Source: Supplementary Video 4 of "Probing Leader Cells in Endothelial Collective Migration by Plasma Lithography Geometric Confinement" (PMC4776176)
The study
The authors confine human umbilical vein endothelial cells (HUVEC) to adhesive patterns made by selective plasma treatment of polystyrene, remove a PDMS blocker to open a cell-free region without scratching, and study how the monolayer migrates and what cells at its edge do in patterns of different shape.

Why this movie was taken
It is the "competing" arrangement. Blockers were placed at both ends of one pattern before seeding, so that removing them leaves a monolayer (600–800 µm long initially) with a cell-free region at each end. The pattern is probably trapezoidal, narrowing towards one end (converging) and widening towards the other (diverging); the frames do not label the ends, which appear to be left and right. Single panel, apparently transmitted-light (phase contrast), no fluorescent marker and no drug treatment stated. No clock is printed and the frame interval is not given; the related figure shows 0.5, 3.5 and 6.5 h after blocker removal. Scale bar 150 µm.

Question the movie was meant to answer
How do cells at the two ends and in the interior move over time, and does movement differ between the ends?

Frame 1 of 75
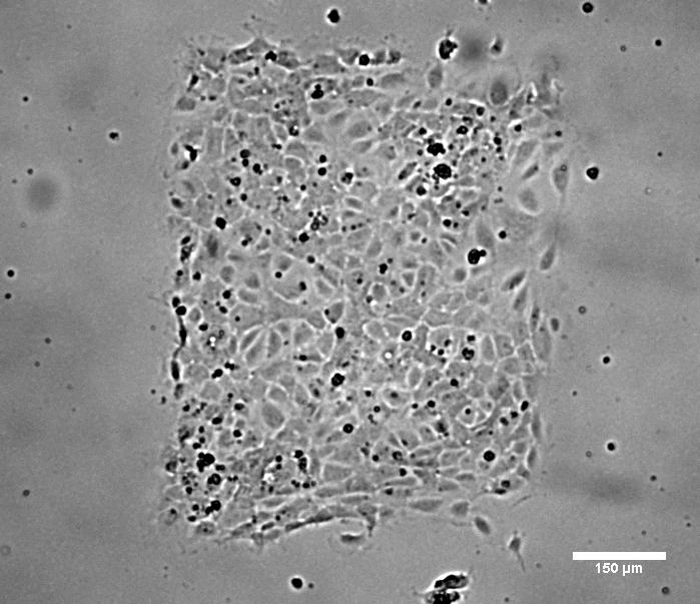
The system is a sheet of human umbilical vein endothelial cells, the cells that line vessels. Within it, VE-cadherin junctions couple neighbours mechanically and integrins grip the substrate. In other endothelial sheets, contact with neighbours restrains protrusion. A cell that gains a free edge can extend an actin-driven lamellipodium and pull on followers through its junctions, sometimes becoming a leader. Here removing two blockers frees both ends of one sheet without wounding it, while poorly adhesive plastic should confine the sides. Interior cells can therefore be recruited toward either end, and the experiment asks whether the pattern's geometry biases that contest.

The sheet is still a compact block about 600 µm long, consistent with an early time after release. Its interior cells are tightly packed and polygonal, with phase-bright borders and no obvious common orientation, so no collective polarity is evident yet. Cells along the lower lateral border lie stretched along it, as expected where adhesion ends. The left end remains nearly straight, whereas the right is looser, with spread or spindle-shaped cells at its margin; perhaps it was seeded more sparsely or has begun to advance. The dark, rounded bodies are probably dead or poorly attached cells and debris. Direction and speed cannot be judged from one frame.

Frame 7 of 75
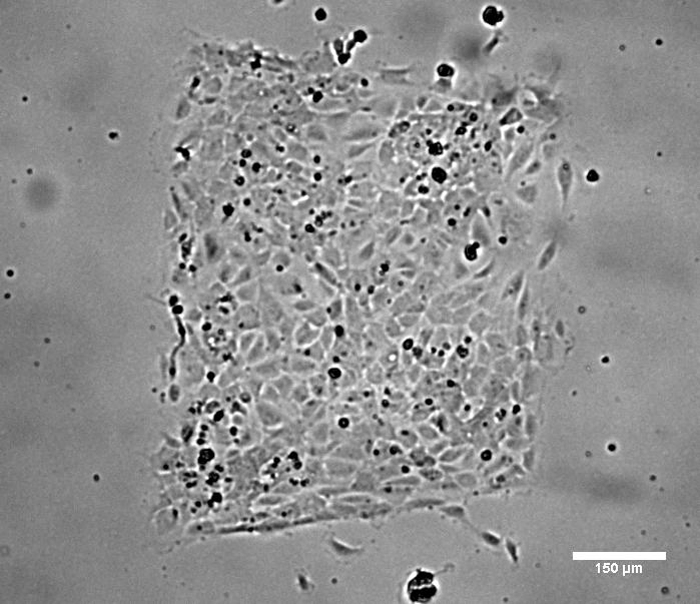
The sheet is tidying its confined sides faster than it is advancing its free ends. Along the lower lateral border, cells draw into a smooth, taut band early in the interval, and the ragged upper border also straightens. Cells there probably fail to adhere beyond the pattern and contract along its edge, perhaps through a shared actomyosin cable, which phase contrast cannot show. A few strays are left outside: a crescent-shaped cell now lies clear of the lower band, and several upper-margin cells have rounded into a detached clump.

At the free ends, cells have only begun to protrude. Thin, flat lamellae appear at the lower left corner, and late in the interval one spreads from the middle of the right margin, as expected for actin-driven spreading after loss of contact. Interior cells change shape and shuffle locally, but show little net drift toward either end, so edge activity has not visibly recruited them. Neither end is clearly ahead.

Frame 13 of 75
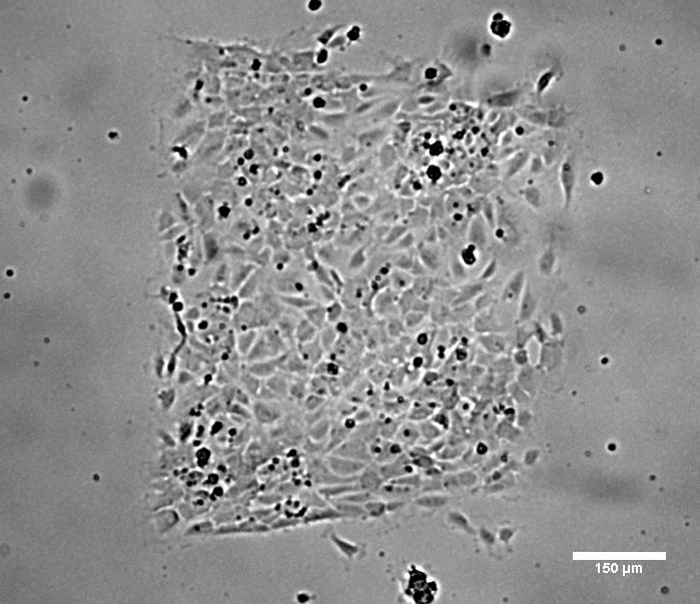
The sheet is still in a slow phase of edge loosening and local rearrangement, with neither end advancing as a coherent front. At the left end, a few marginal cells separate slightly from their neighbours and edge outward, while the upper corner extends a thin process along the lateral border. That cell probably has adhesive substrate ahead and free space beside it, but no followers are visibly drawn behind it, so it is not yet a leader.

On the right, cells near the middle of the margin become more distinct and less tightly packed, yet the outer spindle cells barely travel. The flat lamella seen there earlier has not become a sustained advance, suggesting that protrusions are still transient or poorly anchored. Below the sheet, the trailing chain of cells shortens and breaks up, consistent with weak adhesion beyond the pattern.

Interior cells exchange shape and position locally without a shared direction; the debris riding on them shifts only slightly and in mixed directions. Any pull from the ends therefore remains local.

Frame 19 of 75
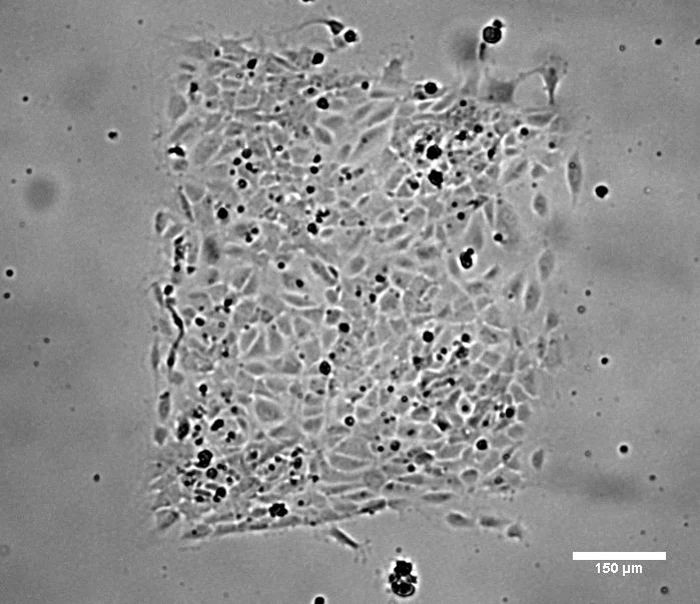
Both free ends are now loosening outward, still by single cells rather than a pulled sheet. Toward the right, the outermost spindle cell and a rounder cell behind it each shift outward by roughly 10 µm, while others barely move. Gaps around them suggest weak junctional coupling, so they act more like scouts than leaders. At the left, several marginal cells edge outward by a similar amount but stay close to the sheet, some lying parallel to its edge. The sheet is taller at the left, so that end is probably the diverging one, but neither end is clearly ahead.

Beyond the upper right border, a compact cell progressively spreads a broad lamella, and by the end a thin strand links it to a flattening neighbour. The stragglers below also elongate. This corrects my earlier emphasis on failed adhesion: the flanks can support attachment and spreading, at least locally.

Interior cells remain polygonal and exchange positions without shared drift, so traction at the ends has not visibly recruited them.

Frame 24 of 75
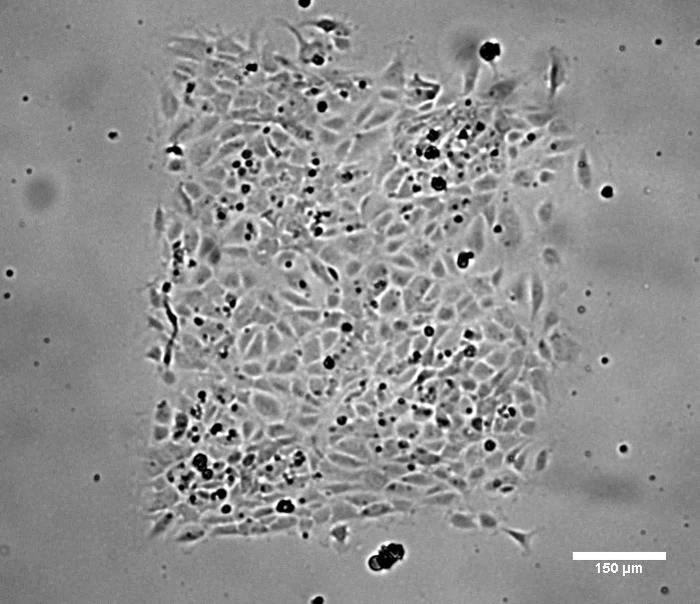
A few right-hand cells are starting to outpace the rest, while the two margins as a whole still edge outward at similar, low rates. The leading spindle cell moves steadily outward by about 12 µm while staying elongated parallel to the edge, so its long axis is not its direction of travel. Near the middle of that margin, a flat cell spreads a broad lamella outward, and neighbours just behind shift slightly the same way. Actin-driven protrusion is probably gaining durable adhesion there, though it is too soon to call this cell a leader. Left marginal cells extend short, pointed processes; most gain only a few micrometres, though some gain 8–13 µm.

The lower lateral band loses its taut outline and becomes uneven, with individual cells and fine protrusions more distinct. This weakens my idea of a persistent contractile cable. Beyond the upper border, the strand joining two spread cells disappears and one narrows into a spindle.

Deep interior cells still show only small, mixed displacements. In the outer 100 µm or so behind each margin, however, cells drift outward by 2–4 µm on average, so edge movement is beginning to be matched inside, weakly.

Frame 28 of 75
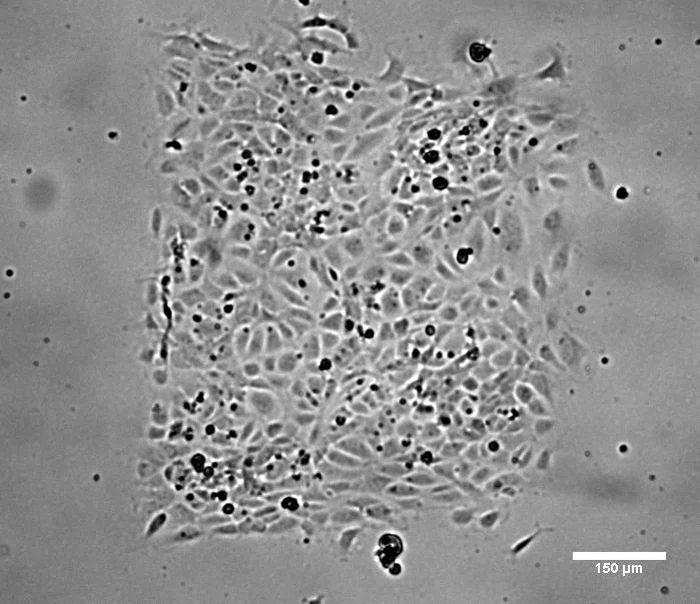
Several right marginal cells now advance in the same direction rather than one scout alone. The outermost spindle cell moves out by about 15–17 µm, still elongated mostly across its path. Two or three cells behind it and near mid-margin, including the flat cell, shift outward by about 10–15 µm. They remain partly separated by gaps, so this looks like parallel migration into free space more than followers being towed. Left marginal cells gain only about 5–10 µm and stay close to the sheet.

Flank cells reshape faster than the sheet advances. Beyond the upper right border, a spindle cell shortens into a broad-fronted triangle, while the stray near the lower right corner changes from triangle to spindle. Both switches are evident midway through the interval, probably through lamellipodial spreading in one and retraction in the other. At the upper left, cells elongate along the border.

Interior cells largely keep their neighbours. The cells 60–150 µm behind each margin drift outward by 2–4 µm while the centre stays still, so marginal movement is accompanied inside only weakly.

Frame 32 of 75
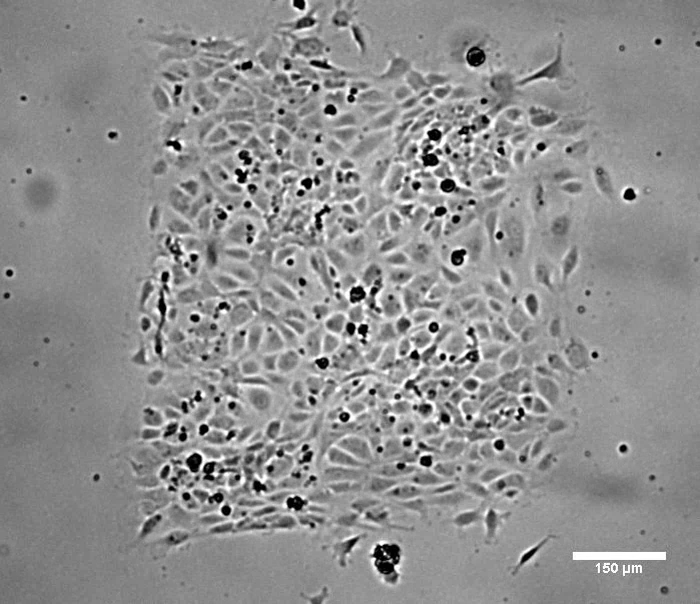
Both halves of the sheet now move outward more clearly with their own ends, so the sheet is stretching rather than shifting as one block. Most left marginal cells advance about 5–10 µm, and cells and attached debris tens of micrometres behind them drift the same way by several micrometres. Several markers behind the right margin drift right by similar amounts, while the centre stays mixed. The cause could be junctional pull or simply cells spreading into freed space.

The fastest cells are still on the right: its outer spindle and a lower spindle, which lengthens, move about 10–15 µm.

Along the left part of the lower border, cells narrow into thin, aligned spindles, so the band partly re-forms, while farther right it stays frayed. Above the sheet, an arched group breaks late into separate cells, suggesting weak contacts. The broad-fronted cell at the upper right lengthens and extends a process to its neighbour, renewing apparent contact.

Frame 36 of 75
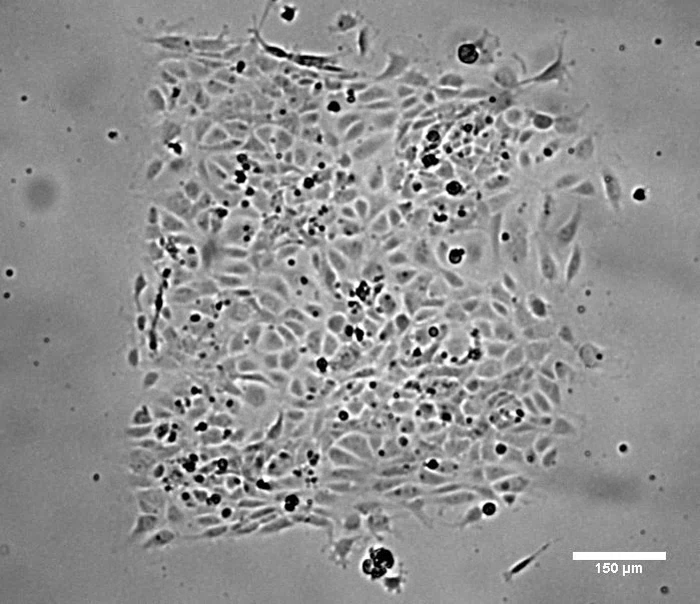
The left margin now advances as fast as the right, so the sheet stretches toward both free ends at similar rates. Left marginal cells advance about 8–18 µm, most near the lower corner, and debris riding just behind them shifts the same way. Right marginal cells move about 6–16 µm, and one lower scout goes slightly further. The flat mid-margin cell there narrows into a tapered shape as it moves, suggesting that it has polarised. It still has no obvious train of followers. Central cells show no shared drift, and outward drift fades to nothing within about 200 µm of either margin.

Along the upper border, cells from the broken-up arched group settle into a taut, end-to-end chain, probably aligned by contact and tension. Below the lower border, a spread cell contracts and then rounds into a dark sphere within one or two frames. Mitotic rounding or death could explain this, and no division is seen. Near the upper right margin, another cell thickens into a dark oval with a phase-bright rim and may also be entering mitosis. My earlier reading of dark, rounded bodies as mostly dead cells or debris was therefore too confident: some may be living, rounded cells.

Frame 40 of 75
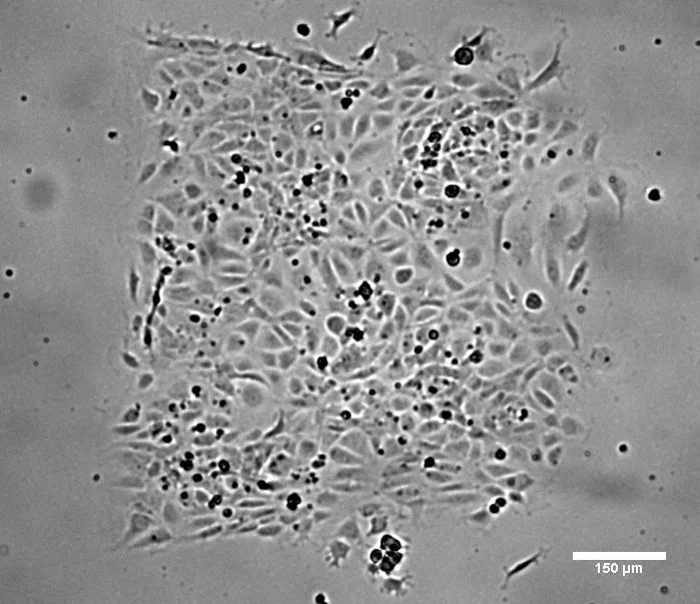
Cells begin to divide at the edges of the stretching sheet. Near the upper right margin, the dark oval splits into two close daughters early in the interval, and they pale and flatten within about two frames. The dark sphere at the lower border then splits into a close pair, so its rounding was mitotic. Just behind the right margin, another oval cell rounds into a sphere, possibly entering mitosis, but it has not divided.

The left end is gaining polarity, most clearly in its lower part. Marginal cells there stretch along their direction of travel and push thin processes outward, and they gain about 10–20 µm, while those farther up advance roughly 5–10 µm, some still lying parallel to the edge. Several neighbours point the same way, so this is probably a small group advancing side by side; no single leader stands out. The right end keeps pace at about 8–15 µm. Its outer cell widens in front and keeps a trailing tail, though gaps still surround it.

Debris behind either margin shifts only a few micrometres outward, and the centre shows no common drift. Along the upper border, a long side process retracts late and the chain becomes a smoother continuous band, consistent with tension or alignment at the border.

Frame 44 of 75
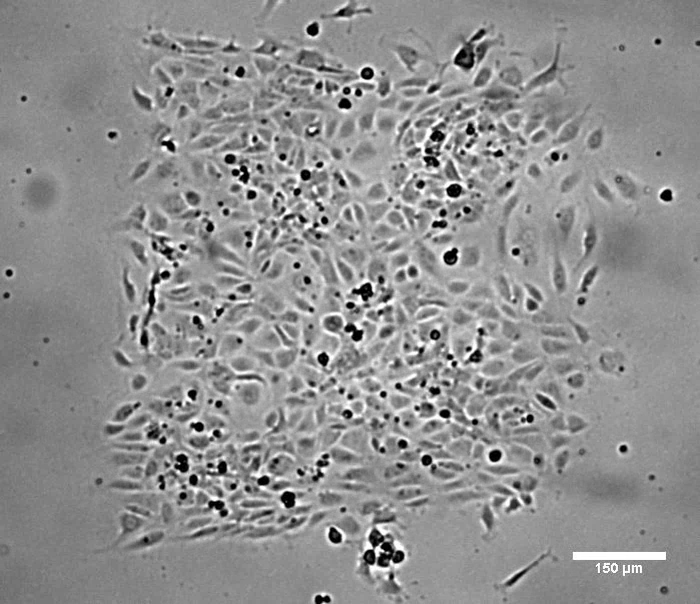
Cell division keeps adding cells, now inside the sheet as well, while both free ends advance. The sphere behind the right margin is replaced by two small, adjacent cells about midway through the interval, so it was mitotic, which settles my earlier uncertainty. A darkened oval cell near the centre also splits into a close pair late in the interval. At the lower border, the two daughters from the earlier division stretch out again. These few divisions could help fill the stretching sheet but cannot account for the edge advance.

Right marginal cells gain about 10–19 µm and left ones about 5–19 µm, most in the lower half, so neither end clearly wins. The outermost right cell retracts its tail and becomes more compact. Debris behind each margin drifts outward by several micrometres, less the deeper it lies, while the centre stays put.

The upper chain loosens into broader, distinct cells, so its alignment does not reflect a lasting cable. Below the sheet, a spiky cell abruptly rounds into a dark body in the last frame; whether it is dividing or dying is unclear.

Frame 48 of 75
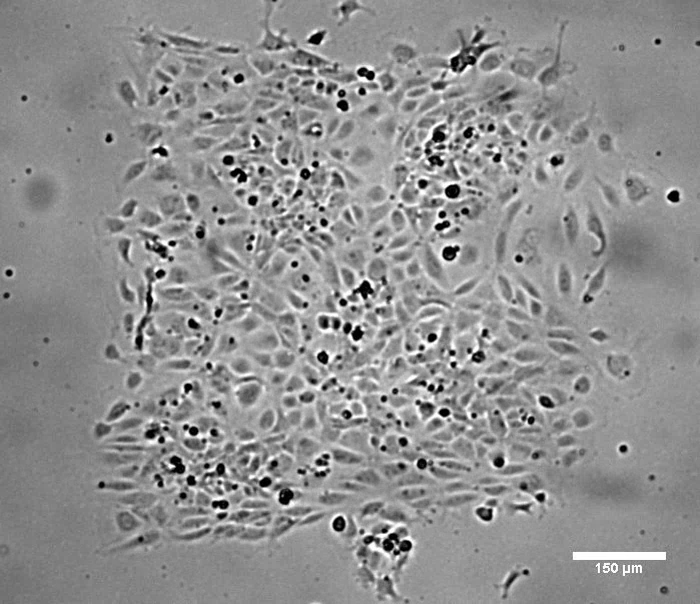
The sheet keeps stretching from both ends at similar rates. Many left marginal cells gain about 6–25 µm, including the upper ones that had lagged, and most right ones about 8–20 µm, with one mid-margin cell moving nearly 30 µm out as a small, compact cell. Outward drift fades with depth on both sides: debris at the left margin moves by up to about 15 µm, cells 60–150 µm in by 3–4 µm, and the centre hardly at all. Junctional pull or spreading into vacated space could both produce this gradient. No single leader towing followers is evident.

Mitosis continues in the dense centre: a rounded cell swells into an oval and splits into two dark daughters in the last frame. A dark sphere near the upper border also becomes a pair, possibly another division.

On the flanks, an upper-border cell joins a long process outside the sheet early in the interval. In the last frame, the lower-right stray spindle abruptly shortens, probably by releasing adhesion, and a neighbour at the corner rounds up; its fate is unclear.

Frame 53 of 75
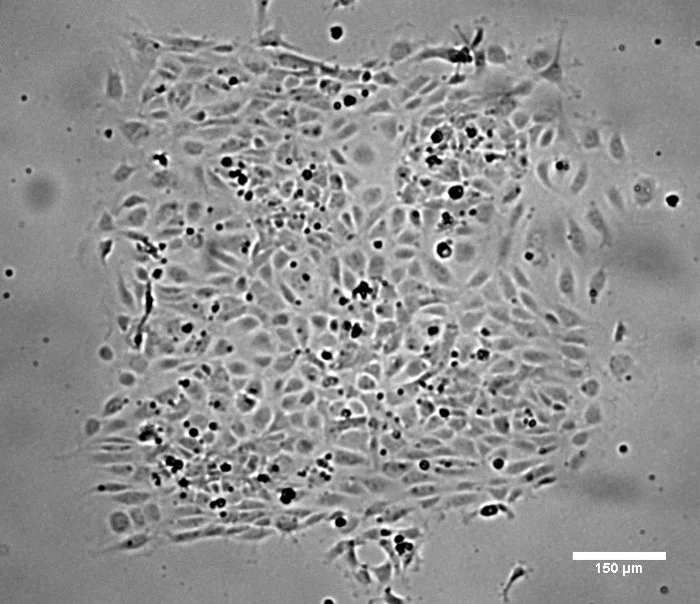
The sheet keeps pulling apart toward both ends, and a large cell deep inside it divides almost in place. In the left interior, a broad, well-spread cell draws in its borders, a dark bar of condensed chromatin appears across it, the bar separates into two, and dark, bright-edged daughters stand there in the last frame. At the lower border, the dark body left by the spiky cell also splits into two, so that rounding was mitotic. Of the two central daughters, one flattens by mid-interval and the other stays small and dark.

The left now matches or slightly exceeds the right. Left marginal cells mostly gain 10–20 µm, and one mid-margin cell moves nearly 30 µm. Thin processes reach well ahead of the lower-left spindles, probably exploring free substrate. Most advancing right-hand cells gain 10–20 µm and the small compact scout about 35 µm, but the large flat mid-margin cell barely moves. Behind both margins, cells drift outward by 4–5 µm at 60–150 µm depth, while the centre stays put.

Below the lower border, the clump spreads and opens into a ring around a gap, probably as its cells gain adhesion while keeping contacts. The shortened stray near the lower right respreads, so its collapse was not death.

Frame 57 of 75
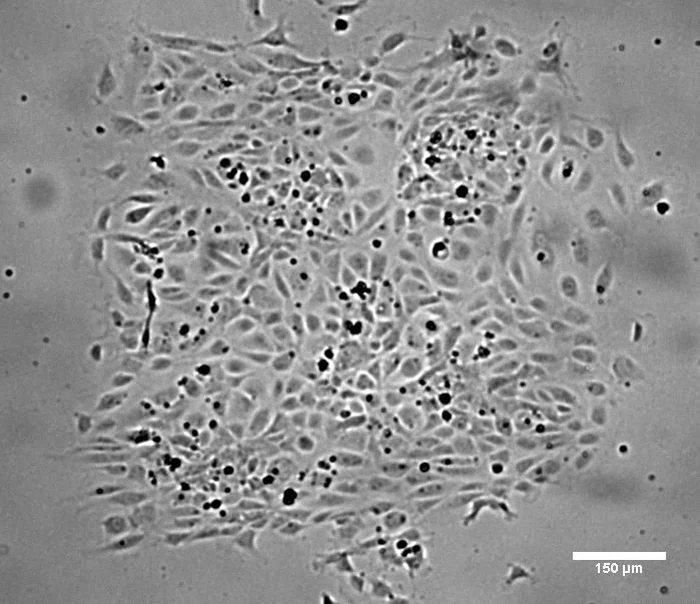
The sheet keeps stretching toward both ends, with the left now slightly more uniform. Left marginal cells along most of the edge gain about 6–15 µm. Right ones range from little movement, as in the large flat mid-margin cell, to nearly 30 µm in the small compact scout, which still runs ahead with no followers. Cells 60–150 µm behind either margin drift outward by 3–4 µm and the centre stays put, so each end draws on its own half of the sheet, less with depth.

At the lower right border, the dark rounded corner cell separates into two rounded bodies early, which then spread into elongated, process-bearing cells by the end. This was most likely mitosis and settles the fate I left open. Farther left on that border, the remaining dark daughter of the earlier division flattens back, a few frames after its sister. In the left interior, the daughters of the large cell pale and spread, also rejoining the sheet. Near the left margin, a cell darkens and gains a phase-bright rim, perhaps starting to round.

The ring below the sheet opens into a loose chain as its cells separate, so those contacts were temporary. A triangular cell also protrudes outward from the lower border, again showing that the flank only partly confines cells.

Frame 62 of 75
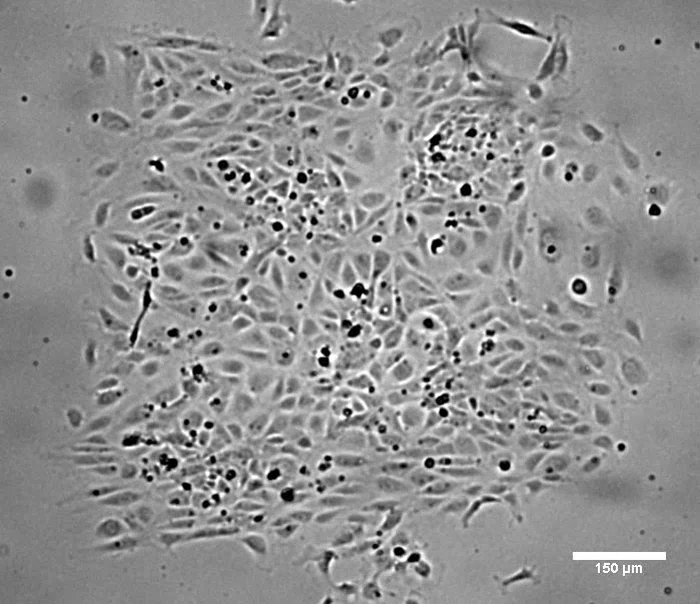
The sheet keeps stretching toward both free ends, with the left still the more uniform. Most left marginal cells gain about 10–20 µm, and the lower-left spindles push thin processes further ahead. On the right, several mid-margin cells gain about 14–20 µm, while upper ones barely move. The compact scout stops and spreads into a paler spindle, so its lead was transient and it never became a leader. Debris behind the left margin drifts outward by roughly 0–17 µm; cells 60–150 µm behind either margin average about 4 µm outward, and the centre stays put.

A cell just behind the left margin contracts into a dark, phase-bright-rimmed oval and is pinching in two by the last frame, so it is completing mitosis. Near the right margin, a flat cell moves outward and progressively rounds into a dark, phase-bright-rimmed sphere. It is probably entering mitosis, though no division is seen and detachment is possible.

Beyond the upper right border, spread cells abruptly pull into taut spindles and strands around an open gap in the last frame. Actomyosin contraction with partial release of adhesions would explain this speed; the apparent contacts between them persist. Nothing similar happens inside the sheet, where neighbours probably brace one another.

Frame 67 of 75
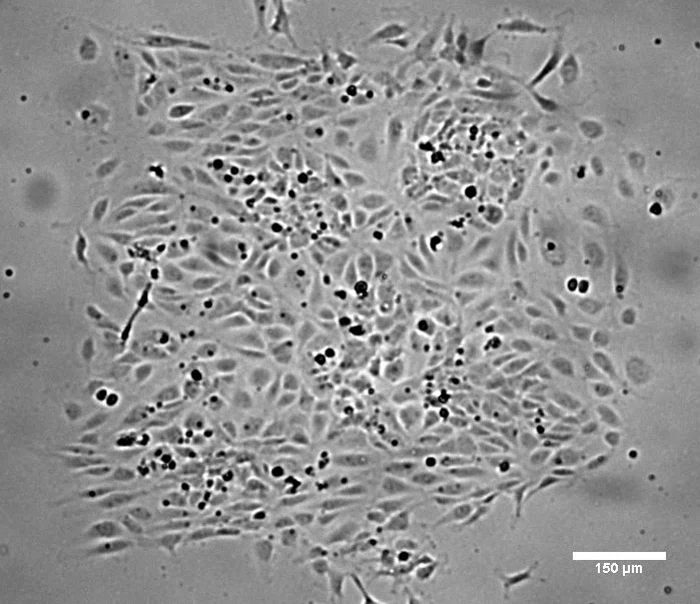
Cells dividing at both free margins are now adding to a sheet that keeps stretching. The phase-bright-rimmed sphere behind the right margin persists until the last frame, then becomes two close daughters, settling its fate as mitosis. Near the left margin, a cell rounds early in the interval and also splits in the last frame. Farther up that margin, the cell that was pinching in two completes its division, and its daughters respread into elongated cells.

Advance remains uneven. One upper-left cell gains almost 30 µm and its neighbour at the corner moves about as far, but partly toward the flank; most left marginal cells gain only 0–20 µm, so the left is less uniform than before. Right cells gain about 5–18 µm; one outer spindle shortens into a compact body without advancing. Cells 60–150 µm behind either margin drift outward by 4–5 µm, much more than the centre, so the stretch is graded.

Above the right corner, the contracted ring opens as a strand is lost and a rounded cell spreads into a spindle; those contacts were temporary. In the lower interior, a dark sphere becomes irregular and crescent-shaped, possibly dying.

